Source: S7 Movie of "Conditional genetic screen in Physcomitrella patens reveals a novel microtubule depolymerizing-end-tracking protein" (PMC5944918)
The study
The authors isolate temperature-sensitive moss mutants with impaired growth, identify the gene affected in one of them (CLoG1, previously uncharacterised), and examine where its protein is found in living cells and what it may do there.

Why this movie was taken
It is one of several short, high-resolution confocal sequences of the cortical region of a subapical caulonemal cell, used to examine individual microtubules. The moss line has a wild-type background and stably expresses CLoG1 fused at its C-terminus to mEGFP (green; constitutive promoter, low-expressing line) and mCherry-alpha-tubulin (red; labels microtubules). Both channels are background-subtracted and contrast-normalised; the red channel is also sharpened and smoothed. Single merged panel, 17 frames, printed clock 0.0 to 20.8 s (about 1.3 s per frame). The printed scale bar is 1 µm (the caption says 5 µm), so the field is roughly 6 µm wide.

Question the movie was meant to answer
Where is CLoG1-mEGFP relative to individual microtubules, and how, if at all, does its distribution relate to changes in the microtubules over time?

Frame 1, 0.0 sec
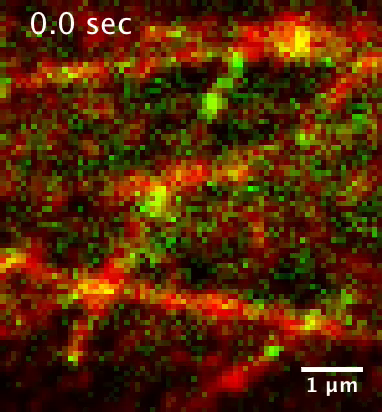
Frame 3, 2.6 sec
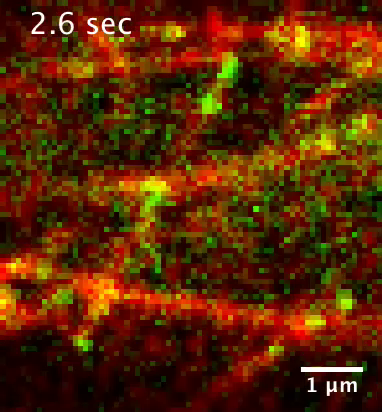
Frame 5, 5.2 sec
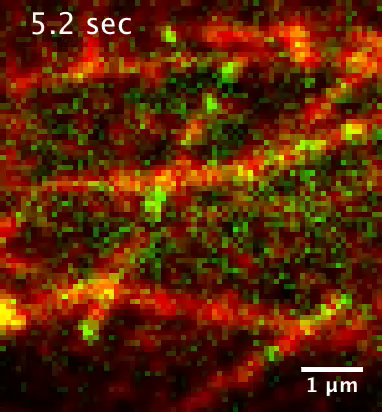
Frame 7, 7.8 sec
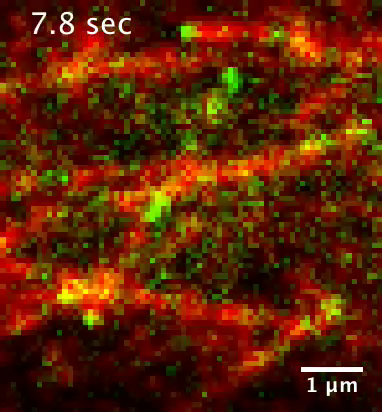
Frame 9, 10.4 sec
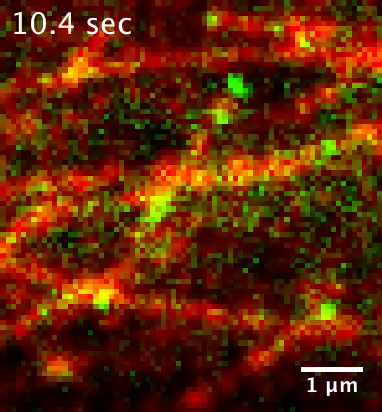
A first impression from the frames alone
Retreating ends run into stationary CLoG1 patches and merge with them. Seen in three places: the outer upper spot closes on a nearly fixed inner spot and the pair becomes one compact spot; the lower tip runs into a patch that had stayed put for about 15 s; the upper-right cap meets a fixed patch. In each case the interior patch holds still until the end arrives. Inference: a shrinking end may collect lattice-bound CLoG1, and a protein pool growing with polymer lost could alter shrinkage or promote oligomerisation. Fresh binding at the end would look similar, and normalised contrast prevents a mass balance.

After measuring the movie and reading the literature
Shrinking microtubule ends reach fixed CLoG1 patches
In one movie of a moss cell, shrinking microtubule tips carrying the protein CLoG1 reached three CLoG1 patches that had stayed in place, but only one of the three meetings left a spot brighter than either had been at the start, one faded within two frames and one was uninformative, so it is not shown that tips collect the protein.

The test that would settle the question, following patch molecules after contact, cannot be run: the files hold no photoconversion and the green channel is normalised and clipped. What follows is geometry, which is sound, and display-unit signal, which is weak.

In this moss cell one oblique microtubule shortens from both ends, and both ends carry CLoG1. The slow upper end closes on an inner spot, 0.78 to 0.31 µm in frames 1-14 (about 1.7 µm/min), and then one spot remains. The inner spot is not fixed in the image after frame 8, but its distance to the mid patch stays at 1.64-1.93 µm, so it is stationary on a microtubule that swings sideways. The fast lower end covers about 2.7 µm in 17 s and reaches the mid patch at frames 14-15. An upper-right cap becomes unresolved from a fixed spot by frame 16. Contact is thus seen in 3 of 3 places.

The outcomes differ. At the slow end the last spot (4277 units) exceeds the outer (2242) and inner (2973) spots at the start, but not their sum, and the pair had already varied between 3405 and 6231. At the fast end contact gives about 3400, no more than the patch alone (2755-4195), then 2375, then 1064, within noise. The upper-right spot reaches 2758, above its level just before contact but below its 3545 at frame 1. So 1 of 3 contacts is compatible with retention, 1 shows loss and 1 is uninformative.

Other movies show such meetings in 3 of 5 opened (S4, S5, S6), and lasting tip growth in 0 of 3 measured. The S4 tip holds roughly steady and then vanishes near its crossing; the S5 tip has short peaks that do not last; the S6 tip rises by half early and then falls below its start. Bleaching was not measured there, so capture balanced by loss remains open. S8 and S9, viewed only, gave no clear case.

The likeliest reading is that end-bound and lattice CLoG1 blur together on contact and are then partly shed (about 55%, inference); brief or partial capture is about 30%. Any effect on shrinkage or oligomerisation is untested.

The source paper plots this microtubule in Fig 8A and similar convergences in Figs 7 and 8, without comment in the passages read. The nearest outside paper opened shows multivalent NDC80 following shortening ends in vitro. What remains new is a small description of encounters, not a mechanism.

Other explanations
1. Capture: the tip picks up lattice-bound CLoG1. For: the slow end here (1 of 3 contacts), the early S6 rise. Against: the fast end here, no lasting growth in 0 of 3 other movies. Partial or brief capture about 30%; lasting, lossless capture under 10%.
2. Overlap with spots on neighbouring microtubules. For: the mid patch and upper-right spot lie beside other microtubules. Against: the inner upper spot is on a clear stretch, and the mid patch is no longer seen after the end passes. About 10% for the slow pair, higher for the upper-right cap.
3. Fresh binding at the end: cannot be separated from capture here; it may add to any of the above.
4. Inner spot moving toward the tip along the microtubule: counted against by the steady inner-mid distance.

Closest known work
Nearest opened: PMC5944918 (source): same protein, puncta and end tracking; encounters visible in kymographs only. PMC5940359 (opened in passages): in vitro, single NDC80 complexes do not follow shortening ends, multivalent assemblies do and slow them; different protein and system, and I read no passage on stationary spots being met. Not opened, search abstracts only: PMC3277888, a shrinking end reaches a laterally attached yeast kinetochore and tries to tether it, often failing; PMC5674893, outer-kinetochore parts track depolymerizing ends; PMC10756542, SPIRAL2 limits plant minus-end dynamics. Left as new: only the description and measurement of these CLoG1 encounters, with an unresolved outcome.

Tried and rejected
Mass balance along the traced microtubule: contaminated by crossing microtubules, and falls with length. A fixed 1 µm window at the upper end rises from about 5.5-6.1k (frames 1-3) to 8.4k (frame 16), which favours collection, but it comes to include the crossing microtubule, and falls to 6.5k at frame 17. First script failed. Max-projection kymographs used for geometry only. Searches on crosslinker sweeping, spastin and SPIRAL2 gave no closer case. Not done: bleaching correction and per-contact scoring in S4-S6.

